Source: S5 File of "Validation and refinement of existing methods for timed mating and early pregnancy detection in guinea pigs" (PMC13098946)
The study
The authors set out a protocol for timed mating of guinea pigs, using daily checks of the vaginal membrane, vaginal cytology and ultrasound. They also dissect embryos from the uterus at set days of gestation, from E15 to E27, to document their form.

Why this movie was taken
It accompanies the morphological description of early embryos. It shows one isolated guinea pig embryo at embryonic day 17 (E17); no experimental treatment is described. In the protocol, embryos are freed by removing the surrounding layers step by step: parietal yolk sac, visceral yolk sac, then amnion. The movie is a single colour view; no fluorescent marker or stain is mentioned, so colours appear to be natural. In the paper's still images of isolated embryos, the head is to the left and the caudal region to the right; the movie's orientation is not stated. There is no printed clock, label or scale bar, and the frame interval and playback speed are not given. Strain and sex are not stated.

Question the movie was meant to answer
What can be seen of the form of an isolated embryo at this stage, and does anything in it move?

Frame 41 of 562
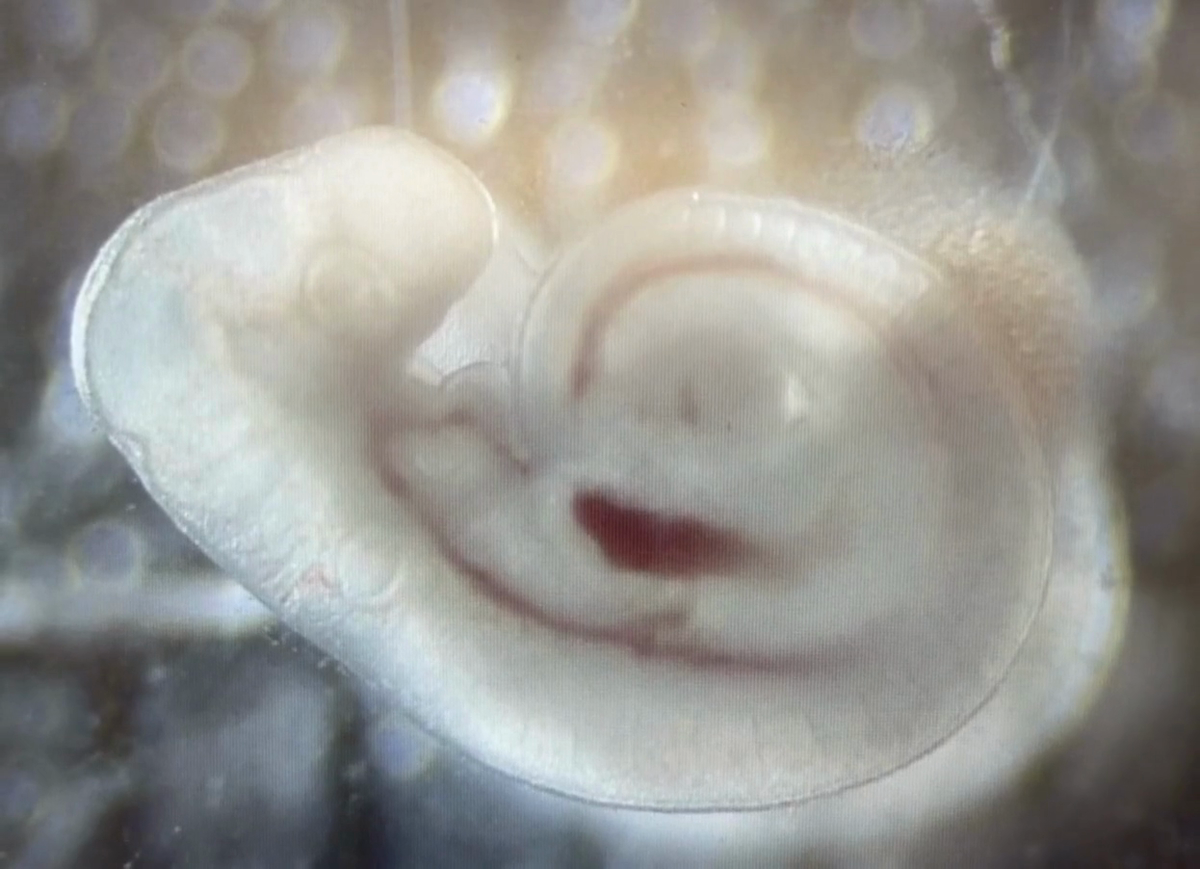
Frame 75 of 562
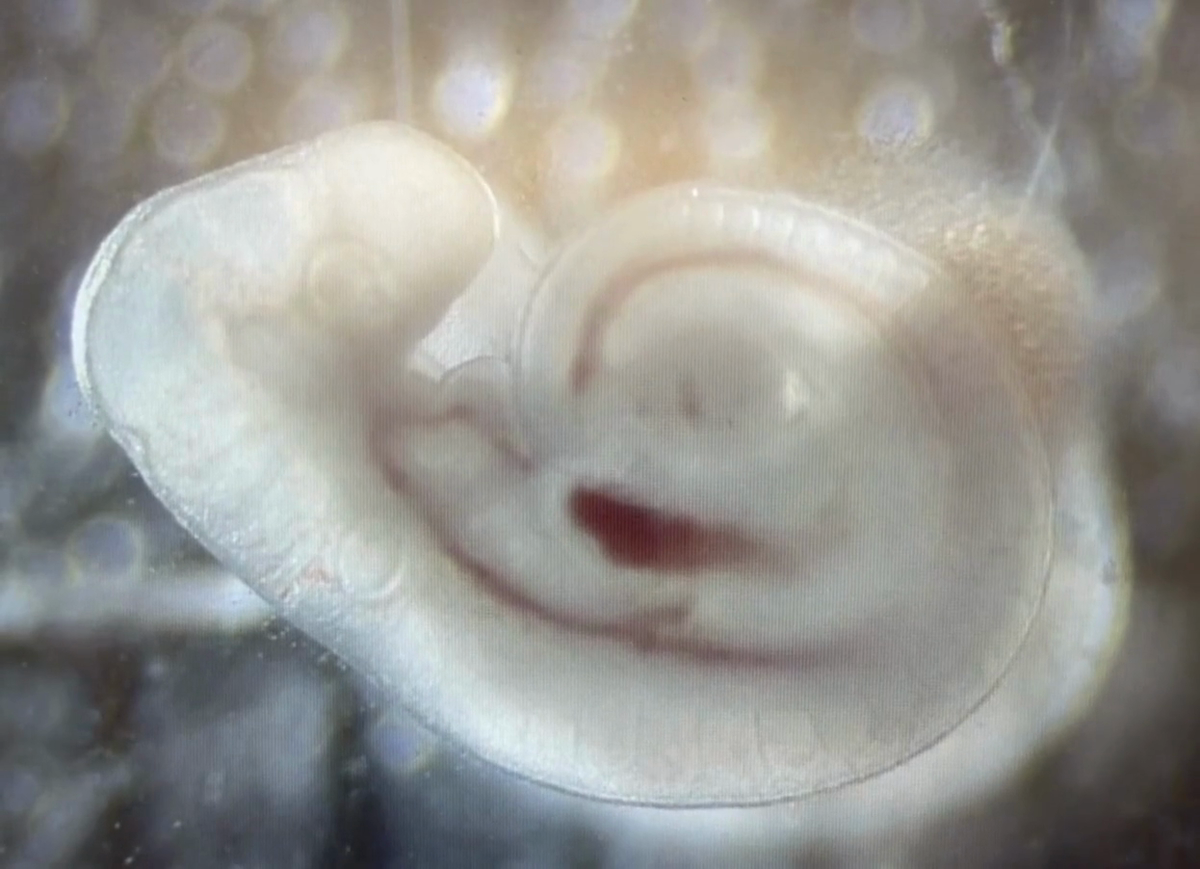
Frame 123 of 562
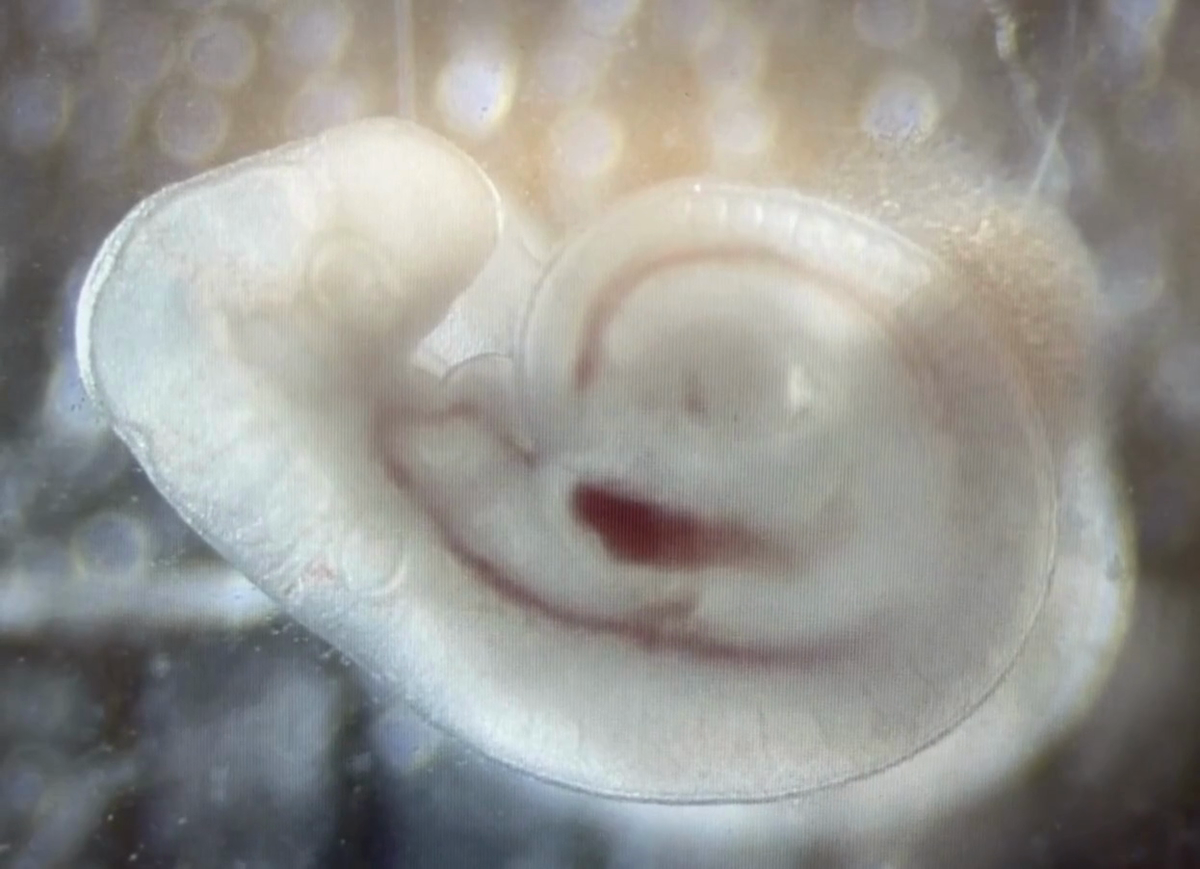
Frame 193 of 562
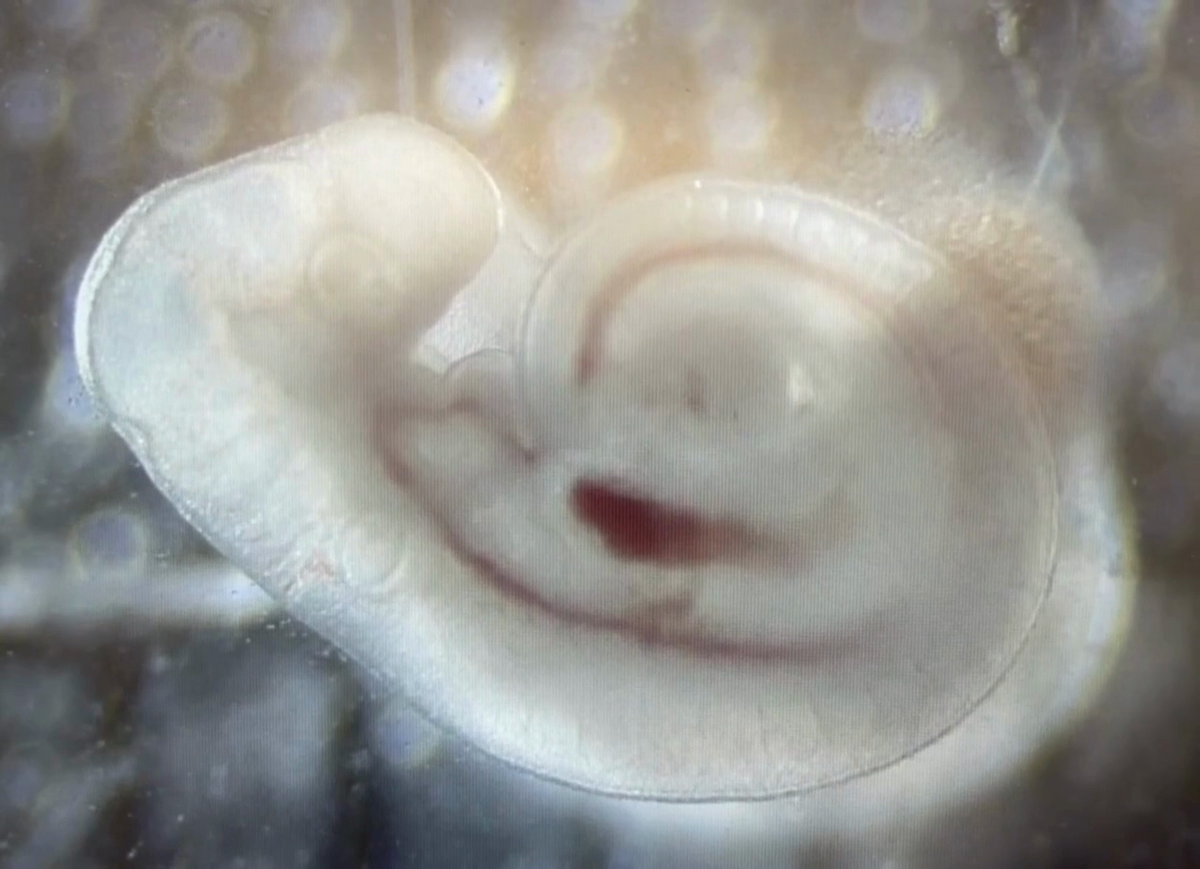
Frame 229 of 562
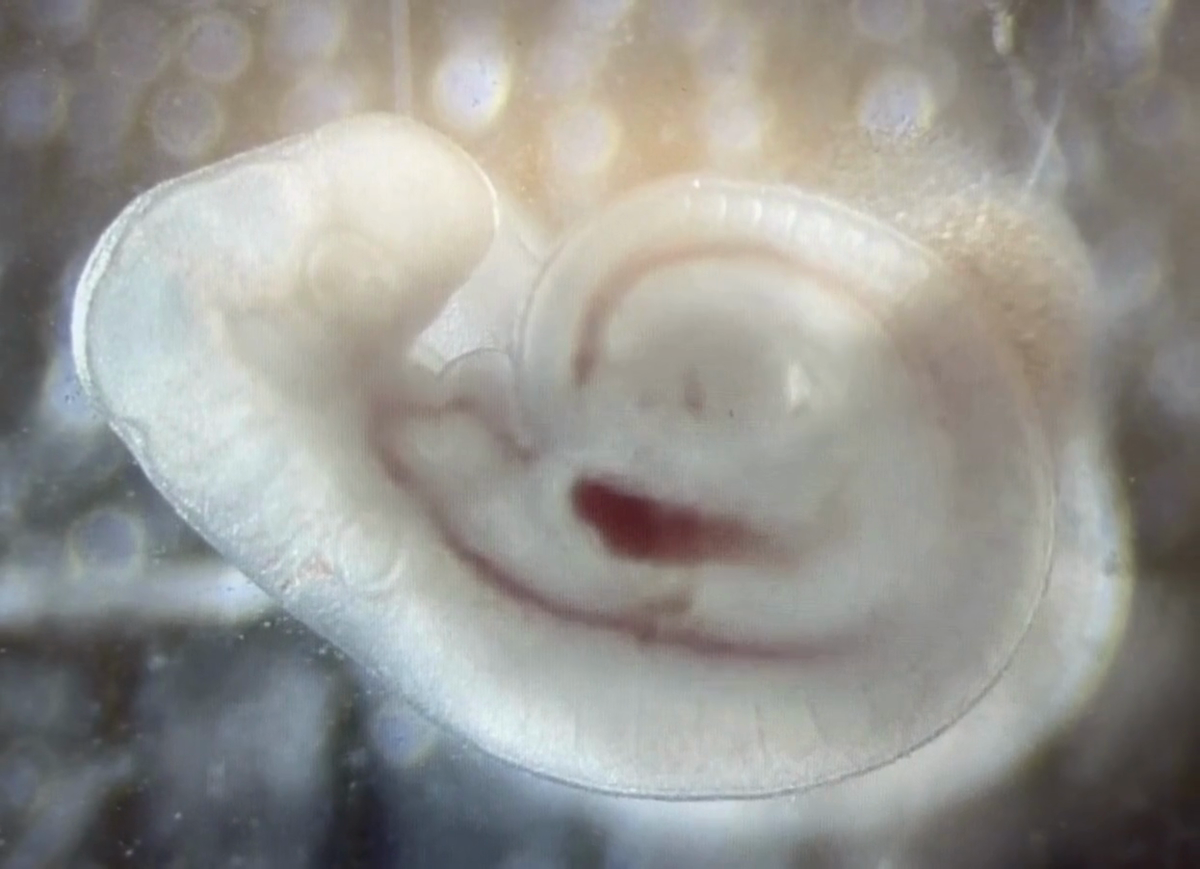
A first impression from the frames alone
A very slow but highly regular heartbeat persists in the isolated embryo. Seen: the blood pool makes four strokes of the same place, direction and similar size, starting near frames 26, 197, 364 and 531, with long rests between. Inference: such even spacing points to one surviving pacemaker rather than random twitches of dying muscle. The rate is only about 9-11 per minute if the file plays in real time at 25-30 frames per second, which is unconfirmed. A deeply slowed pacemaker without visible irregularity is more informative than simple failure, and the background mentions no heartbeat.

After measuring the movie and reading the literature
Slow, even heartbeats in an isolated guinea-pig embryo
In one dissected 17-day guinea pig embryo the heart, which the authors' own caption says is beating, makes four similar strokes at three nearly equal, long intervals; a cooled or oxygen-starved embryo would be expected to beat slowly, but neither temperature nor true speed is known.

What cannot be tested comes first: the movie carries no clock, and no filming speed, temperature or oxygen was found in the paper or protocol. Both the slow rate and its cause are therefore inferences.

What is seen is solid. In this one embryo a dark pool of blood lies where Fig 5F marks the heart. Four of four claimed strokes are present, at frames 26, 197, 364 and 531: the head-side edge of the pool clears while its tail-side end fills. Each changes brightness by 21-25 grey levels. The tail-side signal survives aligning on the head or not aligning at all. Between strokes it never changes by more than a few levels, and no smaller beat appears in it. The head-side edge is noisier, reaching 8 between strokes, with one brief peak near frame 232. Dish and head each slightly left their usual range at one stroke, by under 1 grey level and without recurring. The clip is not looped.

The three intervals, 171, 167 and 167 frames, vary by 1-1.5%. Random twitches would be this even in about 2 of 10,000 draws. A true variation of 5% would still look this even 8% of the time, so 'highly regular' is provisional. One dominant pacemaker is the simplest inference, but a blocked rhythm, with an unseen atrium beating more often, is not excluded. The 9-11 beats per minute holds only for real-time playback.

Visible vessels showed no pulse: none of four regions moved with any stroke, while the same measure picked up the pool every time. Smooth flow of evenly coloured blood would be missed, so this limits rather than contradicts the caption's visible 'circulation'.

The heartbeat is not new. The movie is titled 'Embryo at E17 with a visible beating heart' and the text says the same. Slowness is expected too. The nearest outside report is a cold-stored human embryo that contracted every 20-30 seconds as it warmed. Medaka hearts fall from 21-24 to about 9 per minute when cooled, while mouse embryos incubated at 37 C beat near 109 per minute and slow in low oxygen. No other movie could test repetition; two ultrasound clips gave no interval.

Verdict: strokes confirmed, 4 of 4 in one embryo; regular pacemaker partly supported on three intervals; cause untested. Only the interval measurement adds to the paper. Timed filming during cooling and rewarming would decide.

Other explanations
1) Slowed playback of a faster heart. For: no clock, frame rate or imaging details found. Against: about tenfold slowing would be needed to reach ~100/min, and nothing in the text suggests it. Not testable here. About 10%. 2) Loop or splice. Test run: no duplicates, unequal surroundings from cycle to cycle. <1%. 3) Dish movement, focus or registration artefact. Test run: strokes survive head-based and no registration, opposite sign at the two pool ends; small one-off changes in dish or head do not recur at all strokes. <1%. 4) Random twitches of dying muscle. Poisson timing gives this evenness in about 2 of 10,000 draws; a regular but failing rhythm stays possible. <3% for random twitches. 5) Conduction block or subsidiary pacemaker. No smaller intermediate stroke in the pool (largest 3.6 against 24 or more), but a bloodless atrium could beat unseen. About 15%.

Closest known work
PMC13098946 (opened): same movie, states the heartbeat, no rate found. Nearest outside paper, PMC9225347 (opened, passages): Pflüger's cold-stored human embryo, whose s-shaped heart contracted every 20-30 s as it warmed, and explants at room temperature from 'occasional' to 90-100 bpm; same phenomenon, different species, no interval series seen. PMC3229565 (opened, passages): mouse E9.5 whole embryos about 109 bpm after incubation at 37 C, slowed 15.8% by hypoxia; warm, controlled, far faster. PMC3936829 (opened, passages): early medaka 21-24 bpm at 26 C, about 9 at 15 C, with bradyarrhythmia in one strain; similar nominal rate, but a fish. PMC5835481 (not opened): drug-induced embryonic bradycardia in rat. Left as new: only the measured intervals of this one embryo; no paper timing the E17 guinea pig heart turned up.

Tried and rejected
First crop missed the pool and gave noise; redone. Loop/splice, drift, focus, dish movement and registration artefact rejected. Two-step upstroke about 4-5 frames apart tempts an atrium-then-ventricle reading; not claimed, because compressed video with fine vertical striping (about 3.4 px) could make steps. Jitter as proof of real time: dropped, since the period estimate (32 frames, the filter scale) was uninformative. Vessel motion test failed for memory in a check and was run with a positive control in a check: no pulse. It could still miss smooth flow of evenly coloured blood. S4 rate attempt uninformative.

